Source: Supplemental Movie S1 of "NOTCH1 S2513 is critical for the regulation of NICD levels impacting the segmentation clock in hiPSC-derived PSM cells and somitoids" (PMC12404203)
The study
The authors make somitoids, 3D organoids modelling human somite formation, from gene-edited human iPSCs, and ask how a point mutation in NOTCH1 (serine 2513 to alanine) affects the segmentation clock and somitoid development.

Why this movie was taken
It is the control, a somitoid with wild-type NOTCH1 (tagged with mCHERRY, in cells that also carry HA-HALO-FBXW7), filmed floating before embedding in Matrigel. Somitoids that had started to polarize were selected. Grey is bright-field. The colour overlay is the intensity of HES7-ACHILLES, a YFP-variant reporter of the clock gene HES7; the scale seems to run from blue (low) through magenta to yellow (high), but no colour key is seen in the two frames supplied. Single panel; 10x lens, 245 µm z-stacks every 10 min, 78 to 96 h after the start of differentiation. No clock or axis labels are seen. Scale bar 250 µm.

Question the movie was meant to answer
How do the HES7 reporter signal, its position in the tissue, and the somitoid's shape behave over time?

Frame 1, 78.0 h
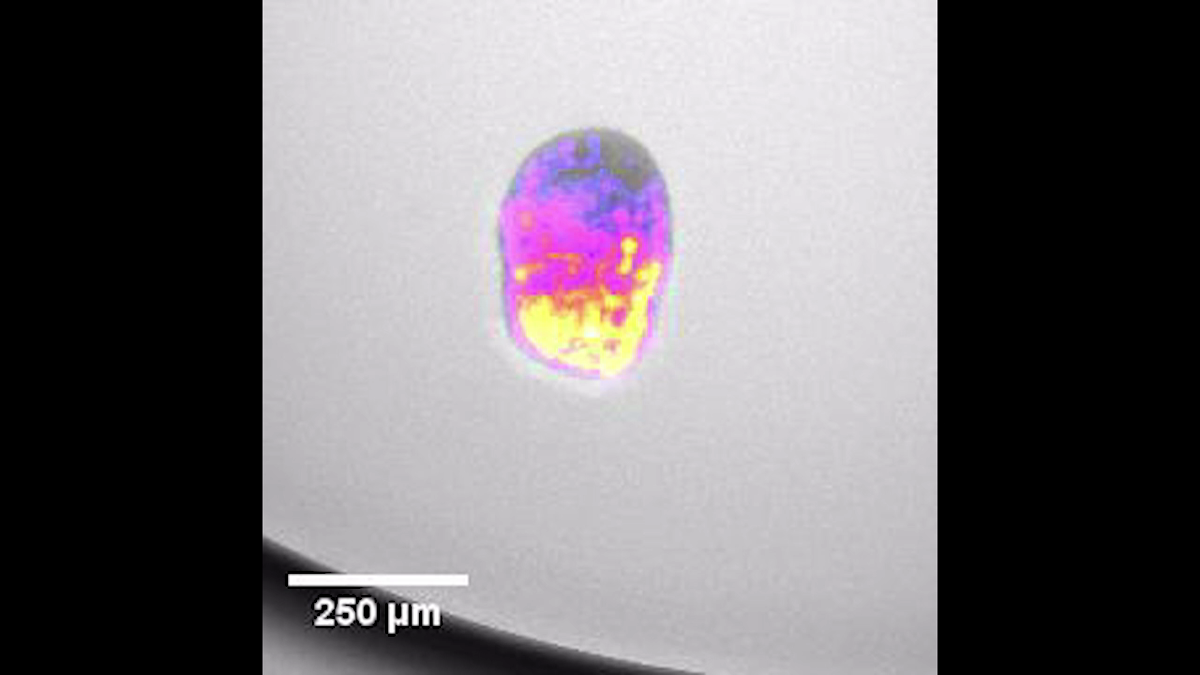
This somitoid is a ball of human iPSC-derived presomitic mesoderm that is breaking symmetry into a head-to-tail axis. In presomitic mesoderm generally, HES7 protein represses its own gene after a delay, so its level rises and falls, about every five hours in human cells. Notch signalling between neighbours helps drive HES7 and keep cells in step, while posterior WNT and FGF keep them immature and cycling. Cells leaving that zone slow, stop oscillating and form somites. FBXW7 binds phosphorylated NOTCH1 intracellular domain and targets it for destruction; serine 2513 lies in that degron, so mutating it should prolong Notch activity. This wild-type somitoid shows the clock with normal turnover.

At 78 h the tissue is already polarized: it is an ovoid of about 350 by 230 µm, smooth-edged and without visible somite boundaries. HES7-ACHILLES is strongest in cells filling one end, intermediate across the middle and weak to undetectable at the other, so the HES7-rich end is probably posterior. Isolated bright cells or clusters ahead of the main domain suggest that neighbours are not perfectly matched in HES7 level. One frame cannot separate a stable gradient from one phase of an oscillation; the next frames must show whether this domain dims and recovers.

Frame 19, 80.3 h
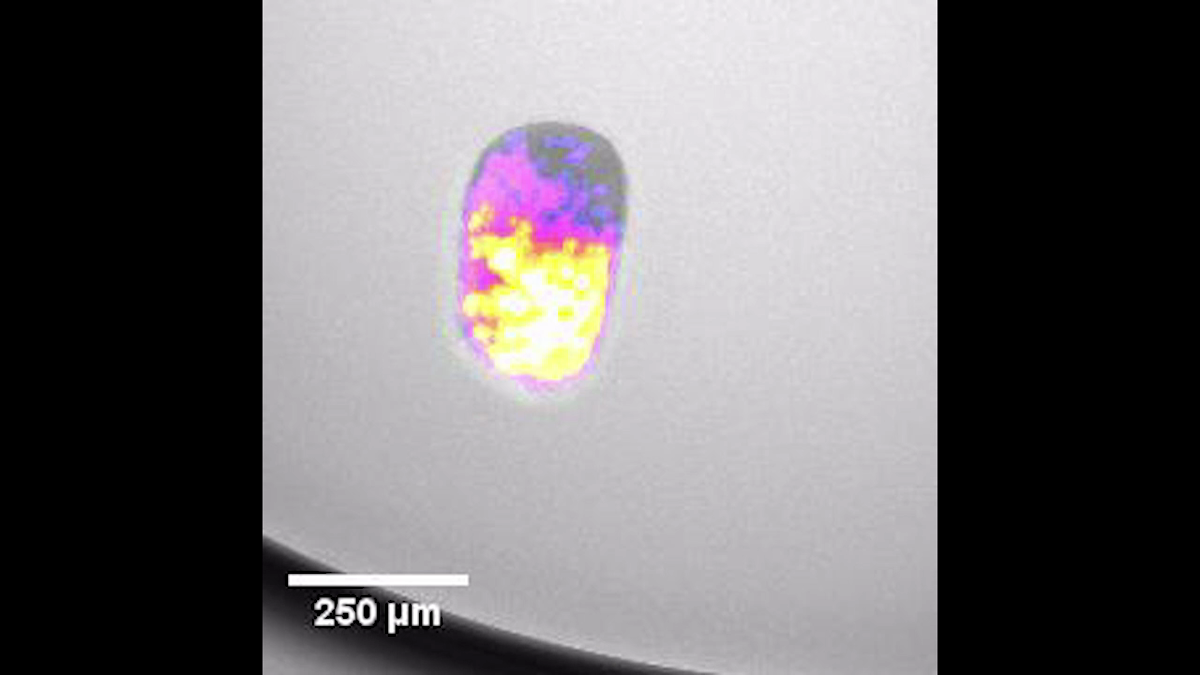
The posterior cells rise together to a HES7 peak, probably as Notch and WNT drive new synthesis faster than HES7's delayed self-repression can stop it. HES7-ACHILLES climbs across the whole posterior domain until about 79.5 h and then holds a plateau, with the brightest cells at the top of the display, so the true peak could be hidden. The high zone also advances headward, from roughly the posterior third to more than half the axis. Scattered cells ahead of it light up first and then merge with it while the outline barely changes, so cells are probably switching on in sequence rather than migrating, as in a phase wave.

The anterior cells split: those on one shoulder lose signal, as expected if they are leaving the clock, while those toward the opposite flank brighten weakly with the posterior and so still seem to be cycling. A pocket on that opposite posterior flank stays dim, so synchrony is incomplete. The somitoid is slightly longer and narrower, with no somite boundaries. A rise alone does not prove oscillation; the posterior must now fall.

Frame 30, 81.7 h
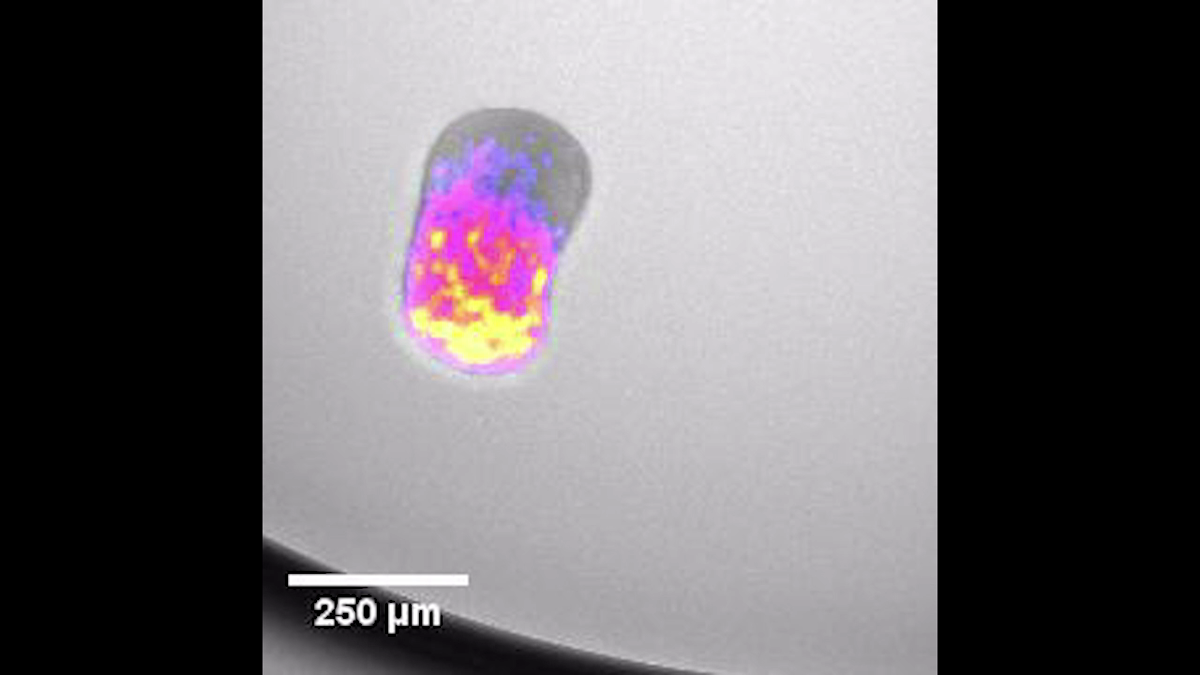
The posterior cells have passed their HES7 peak and are now in a shared falling phase, the fall the last note asked for. Delayed self-repression has probably cut new synthesis while unstable HES7 is degraded. HES7-ACHILLES fades patchily from about 80.6 h and falls fastest between about 80.8 and 81.6 h, when the middle of the axis empties and leaves scattered bright cells that seem to lag their neighbours. A rise and fall within four hours fits a roughly five-hour clock, but recovery is still needed to show a cycle and exclude bleaching.

The posterior tip also dims but stays highest, which fits a higher HES7 level or slower decline there. Ahead of the tip, cells nearer the posterior seem to peak slightly before those nearer the head, by about half an hour, so a shallow headward phase wave on top of a high posterior level remains possible; display saturation makes that lag uncertain.

The anterior cells lose most of their remaining signal, consistent with leaving the clock. A shallow waist forms on one flank near the HES7 border, perhaps as the posterior narrows, although tilting of the floating tissue could contribute; no somite boundary is visible.

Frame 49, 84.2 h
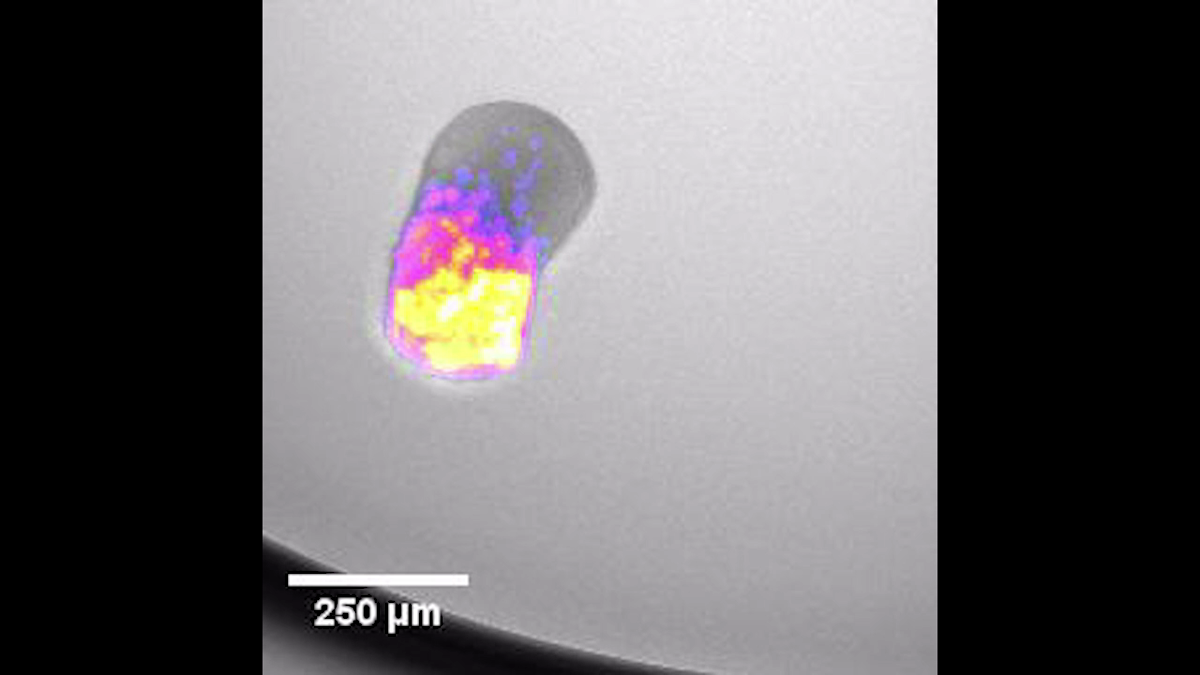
The posterior cells have begun a second HES7 rise, which supplies the recovery the last note needed and rules out bleaching as the sole explanation. HES7-ACHILLES keeps falling mid-axis until about 82.5 h, when the high zone is only a posterior band. It then climbs again, with the front advancing roughly 60 µm headward by 84.2 h. Repressor decay has probably freed the HES7 promoter for renewed Notch- and WNT-driven synthesis. The front is uneven, leading along the waisted flank at first, so synchrony remains imperfect. Its posterior-to-anterior order revives the phase-wave reading, although the tip stays near the top of the display, which may hide its own cycle.

The anterior cells do not join this rise: the continuous HES7 domain retreats tailward, leaving sparse weak cells, as expected if more cells are leaving the clock. The waist deepens between a rounded anterior and a narrower posterior, and the tissue lengthens slightly, suggesting axial remodelling without visible somite boundaries.

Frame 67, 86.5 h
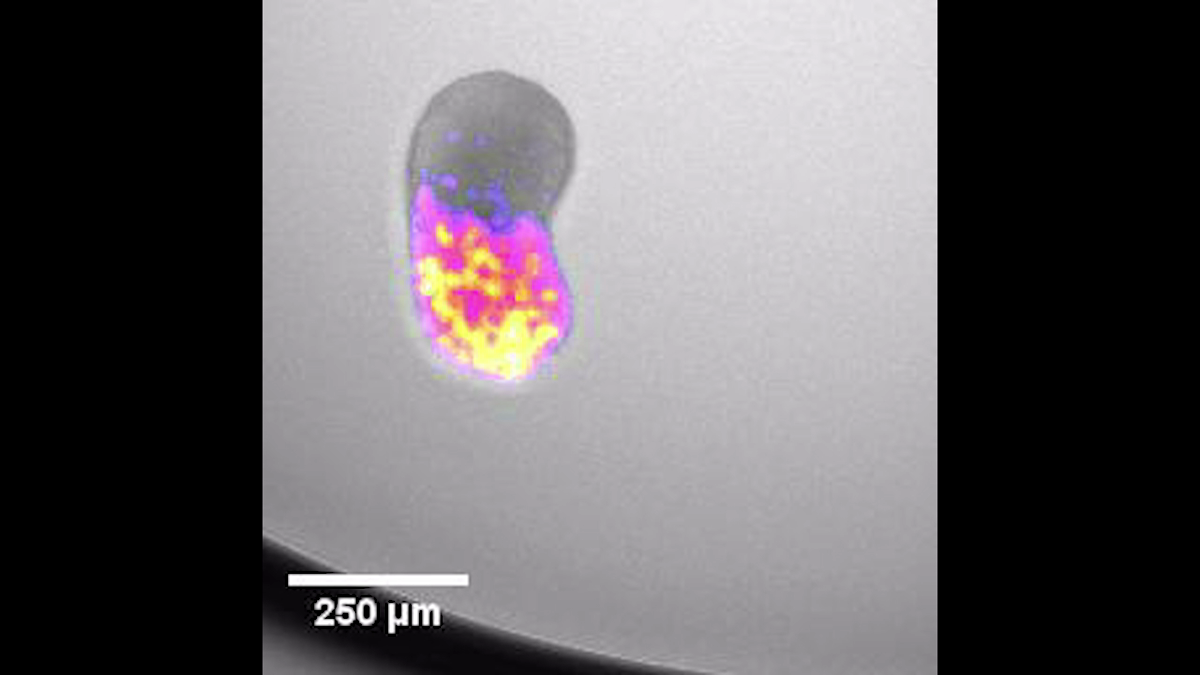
The posterior cells complete a second HES7 pulse and are falling together again, so the clock is now clearly repeating. HES7-ACHILLES spreads headward almost to the waist, is highest and most continuous at about 84.9 to 85.3 h, then breaks up, with the steepest loss after 85.7 h. The first peak was near 79.8 h, giving an interval of roughly 5 h, as expected for human cells. Delayed HES7 self-repression and rapid protein turnover probably drive this fall too.

The pulse peaks later in cells nearer the head, by about an hour across the 100 µm or so ahead of the tip, as in a headward phase wave; such waves are known in human somitoids (PMC9050736). Cells on the waisted flank also peak and dim up to an hour before those on the opposite flank. Tip cells stay brightest while gaps open ahead of them, so the wave seems to ride on a high posterior level. Bright and dim neighbours show that synchrony is loose.

The anterior cells stay almost dark, and the HES7 border settles near the waist, probably where cells leave the clock. The somitoid lengthens by about a tenth, to roughly 450 µm, and the posterior bulges below a deeper waist, suggesting axial growth or rearrangement, though tilting may contribute. No somite boundaries are visible.

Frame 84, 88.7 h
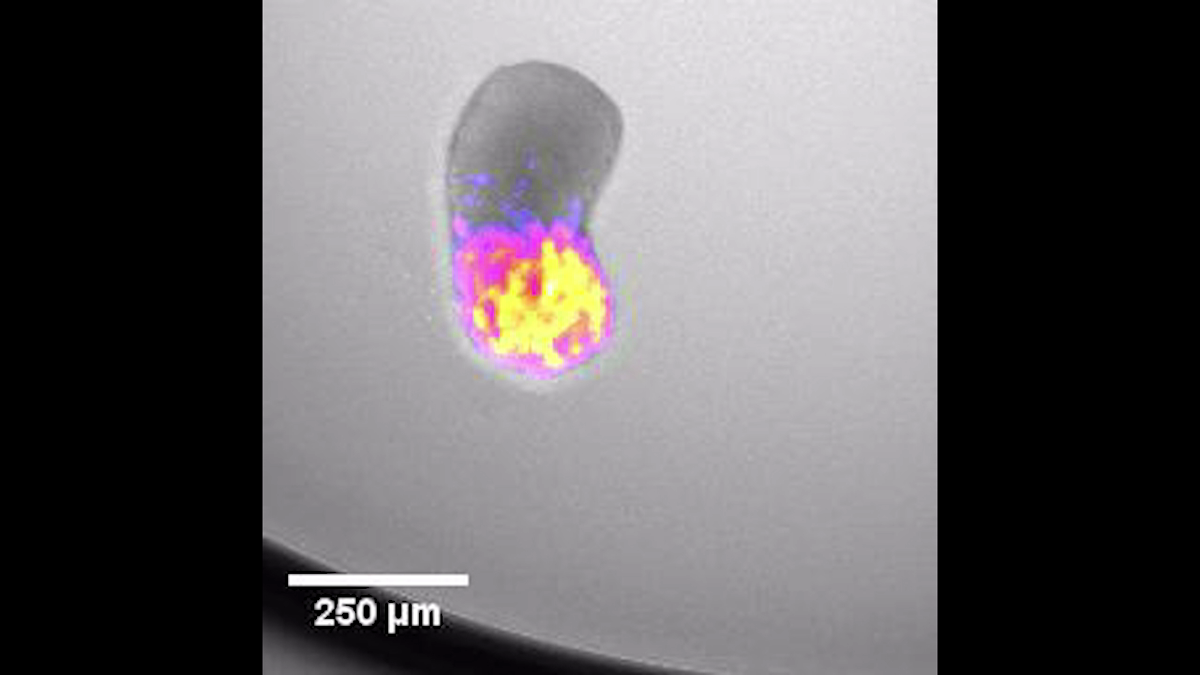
The posterior cells finish their second fall and start a third HES7 rise. HES7-ACHILLES drains from the middle of the posterior domain until about 87.3 h, leaving a bright band at the tip. It then recovers slowly, and sharply after 87.9 h, with the front spreading headward toward the waist. The previous trough was near 82.5 h, so troughs agree with peaks on a period close to five hours. Repressor decay has probably released the HES7 promoter again.

The trough passes headward, reaching cells near the waist about an hour after the middle of the domain, and cells along the waisted flank again lead the recovery. The outermost tip now dims while cells ahead of it brighten, so the tip is out of step with the middle, with display saturation hiding much of any cycle there, although tilting could mimic this.

The anterior cells stay nearly dark apart from transient weak specks. Their territory lengthens by about 35 µm while the HES7 domain shortens by about 20 µm. Cells may be leaving the clock faster than the posterior replaces them, but cells at the border are only just past their own trough, which would also make the domain look short. The tissue bends at the waist, still without visible somite boundaries.

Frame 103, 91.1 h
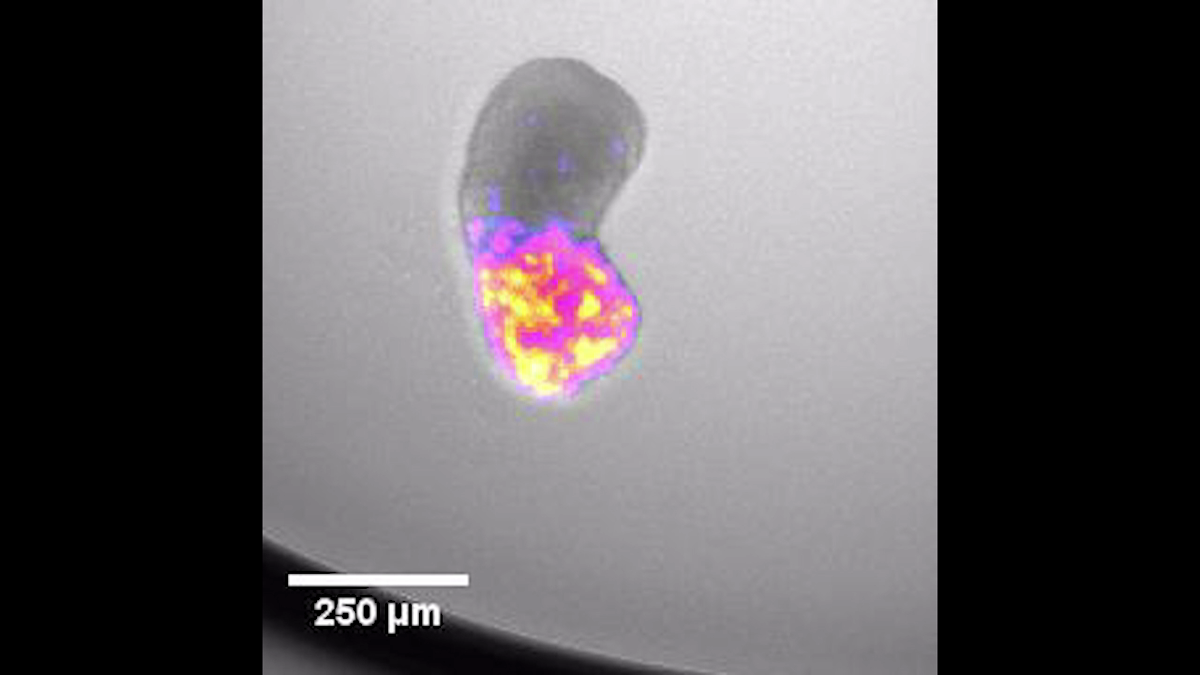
The posterior cells complete their third HES7 pulse and begin a third fall. HES7-ACHILLES peaks at about 89.4 to 89.8 h, then breaks up from the middle of the domain, with clear loss by 91.1 h. Peaks near 79.8, 85.0 and 89.6 h put the period at about 4.9 h. The pulses are weaker on screen each time: the area of cells at high HES7-ACHILLES at this peak is about two fifths smaller than at the first. Loss of posterior HES7, poorer synchrony, bleaching or tilting could each contribute, and saturation hides the true amplitude. HES7 self-repression and turnover probably drive the fall as before.

Cells on the waisted flank, which led the rise, also dim early, whereas the opposite flank fills in late and stays bright. This suggests a phase offset across the tissue as well as along its axis. The tip recovers from its brief dip to a weak high near 90.4 h, after the middle has peaked, so it does not simply cycle ahead of the middle.

The anterior cells stay nearly dark, and the HES7 border holds near the waist. The posterior domain regains its length and bulges, which fits the border cells passing their trough and joining the pulse; growth, rearrangement or tilting could contribute. No somite boundaries are visible.

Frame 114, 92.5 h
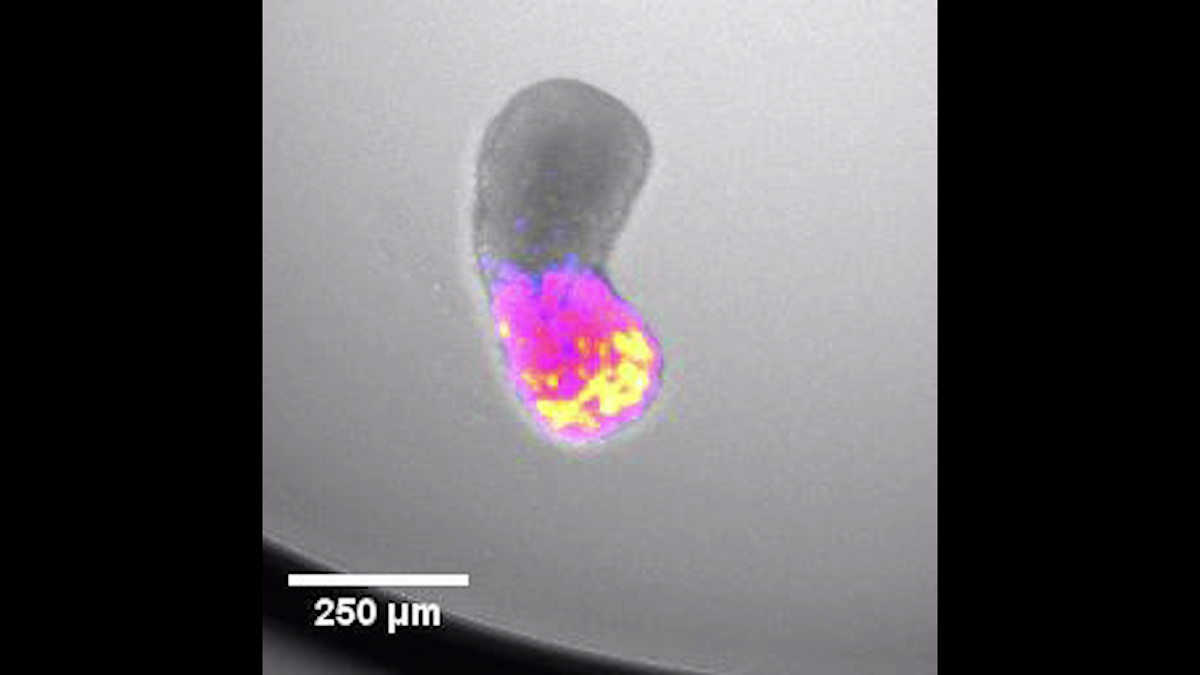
The posterior cells finish their third HES7 fall and begin a fourth rise, so the clock is still running. HES7-ACHILLES thins through the middle of the domain until about 92.0 h, then climbs on the bulging waisted flank, where bright patches merge toward the tip by 92.5 h. Troughs near 82.5, 87.3 and 92.0 h agree with a period a little under five hours. Decay of the HES7 repressor has probably freed its promoter again.

The waisted flank leads while the opposite flank is still losing signal, which strengthens the case for a phase offset across the tissue. The tip shrinks only modestly near the trough and never clears.

The weak headward fringe on the opposite flank recedes, leaving a more even border near the waist. The HES7-negative anterior lengthens by roughly 30 µm while the HES7 domain keeps its length, as expected if clock exit and posterior replacement are about balanced, although the bend is opening and tilting may contribute. No somite boundaries are visible.

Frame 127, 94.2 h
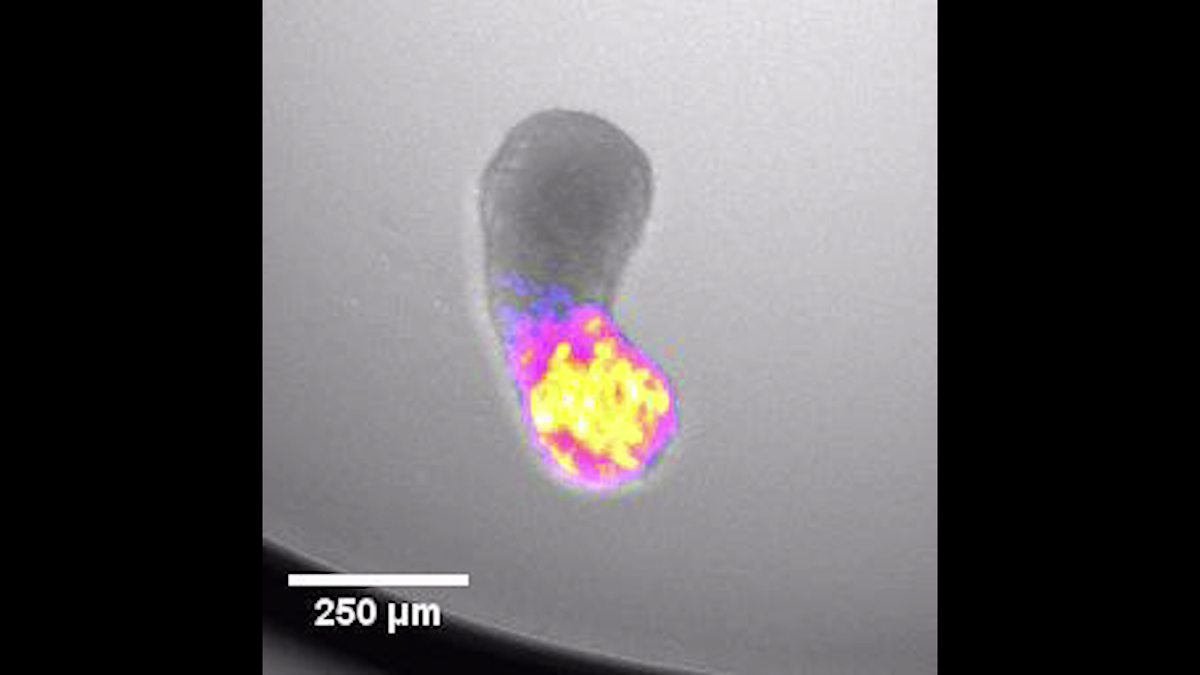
The posterior cells carry their fourth HES7 rise to a high, probably near-peak state, with synthesis again outrunning delayed self-repression. HES7-ACHILLES spreads from the bulging waisted flank through the middle to the opposite flank and headward toward the waist. It rises fastest between 93.0 and 93.4 h, then fills in more slowly to 94.2 h. A peak near this time would fit the spacing of a little under 5 h, but the next fall must confirm it. The flank order repeats earlier rises, with the opposite flank about half an hour late, so the phase offset across the tissue looks persistent.

Tip cells do not join this rise. They dim further from about 93.4 h and by 94.2 h are well below the middle of the domain, at about half their starting signal. The most posterior cells may be losing HES7 or running out of phase with the middle, although bleaching or the tip tilting away could contribute.

On the opposite flank, cells nearest the waist fade to weak signal as the HES7-negative territory lengthens, probably because they are leaving the clock. Anterior cells show only transient weak specks, and no somite boundaries are visible.

